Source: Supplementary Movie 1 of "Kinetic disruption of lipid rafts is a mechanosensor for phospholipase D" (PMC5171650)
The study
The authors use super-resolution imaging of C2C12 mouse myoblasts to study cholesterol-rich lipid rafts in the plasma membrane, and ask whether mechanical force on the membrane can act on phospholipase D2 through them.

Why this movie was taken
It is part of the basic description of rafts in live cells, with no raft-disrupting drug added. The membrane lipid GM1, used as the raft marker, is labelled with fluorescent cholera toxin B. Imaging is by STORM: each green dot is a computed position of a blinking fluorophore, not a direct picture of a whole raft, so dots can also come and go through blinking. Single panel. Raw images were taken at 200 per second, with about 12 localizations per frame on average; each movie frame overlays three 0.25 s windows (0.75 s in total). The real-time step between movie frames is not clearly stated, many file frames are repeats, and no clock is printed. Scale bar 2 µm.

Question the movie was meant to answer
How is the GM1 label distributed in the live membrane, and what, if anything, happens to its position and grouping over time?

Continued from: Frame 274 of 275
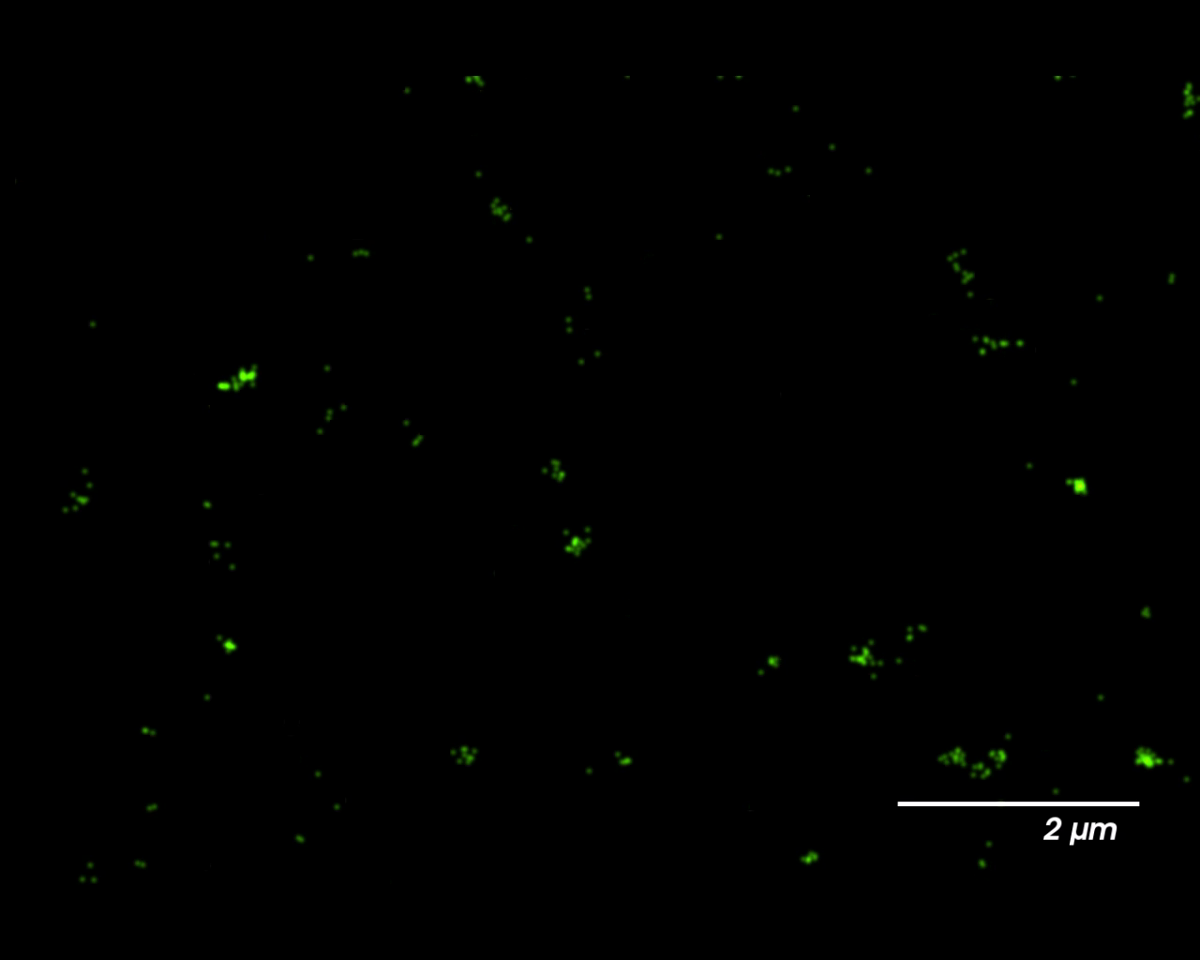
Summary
Myoblast GM1, an outer-leaflet glycolipid whose saturated forms pack with cholesterol into nanodomains, stays in patches separated by sparse membrane throughout this untreated recording. At frame 1 nearly forty dense groups range from compact ones of 100 to 250 nm to loose scatters and streaks, and they keep switching between these states. Between frames 20 and 25 the signal jumps by about half across the field, probably from the recording or fluorophores, because the drug-treated companion makes a similar step. It then falls steadily: by frame 274 it is about 70% below frame 1 and dense groups number about fifteen. The remaining label is still clustered, so groups are lost whole, probably largely by bleaching, rather than dissolving into an even spread. Groups often persist: about half reappear within 0.15 µm at the next distinct image, and about one in nine sites is occupied again 40 images later, well above the 3% expected by chance. Shifts of 0.2 to 0.4 µm are about twice as common as chance pairing; apparent hops of 0.4 to 1 µm are not reliably above it. The central domain holds its site until about frame 187, disperses by frame 196, and the site refills at times from frame 219. The frame 74 merger candidate fades; the frame 97 candidate reopens by frame 103. Times are file frames only, because real intervals are unknown and only 99 of the 275 frames are distinct.

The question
GM1 label is clustered at every time sampled, and its groups are dynamic: many stay near one site, while others shift, spread, tighten, appear or vanish. The movie answers the distribution question clearly for the labelled GM1 and the dynamics question partly. Site persistence and short shifts are supported; individual long hops, handovers and lasting fusion are not shown. Blinking, overlapping paths and unknown frame intervals prevent secure tracking, lifetimes or diffusion rates. A compact group could be as little as one repeatedly blinking toxin complex, and cholera toxin B itself enlarges GM1 domains in other cells (PMC8209009). The companion recording with cholesterol removed also shows label in groups and fades similarly, so clustering or fading alone does not prove that these groups are native rafts.

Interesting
First, GM1 groups recur at a few sites, such as the central, left and upper-right ones, after intervals when they are nearly empty. This could mean durable traps with exchangeable contents, or stationary label going dark and returning. I am confident of recurrence, less of exchange. Actin slows cholera toxin B in other cells while caveolae do not (PMC3325267), so two-colour imaging with actin, plus latrunculin, would be the first test.

Second, some GM1 forms lines about 1 to 1.7 µm long (frames 43, 125 and 219). If one domain drew such a line within 0.75 s, it moved fast; otherwise neighbours overlap or GM1 follows a membrane fold. The frame 125 line resolves into two groups, which favours neighbours there. My confidence in any single cause is low. Time-coded single-particle tracking with a membrane dye would separate these.

Third, domains loosen without deliberate force or drug, most clearly around frame 190. In other work force separates phospholipase D2 from GM1 clusters (PMC10942622); if the enzyme follows GM1, resting cells might release some spontaneously. Loosening is fairly convincing, but release is a guess. Simultaneous imaging of phospholipase D2 and a phosphatidic acid sensor, using a monovalent GM1 label, would test it.

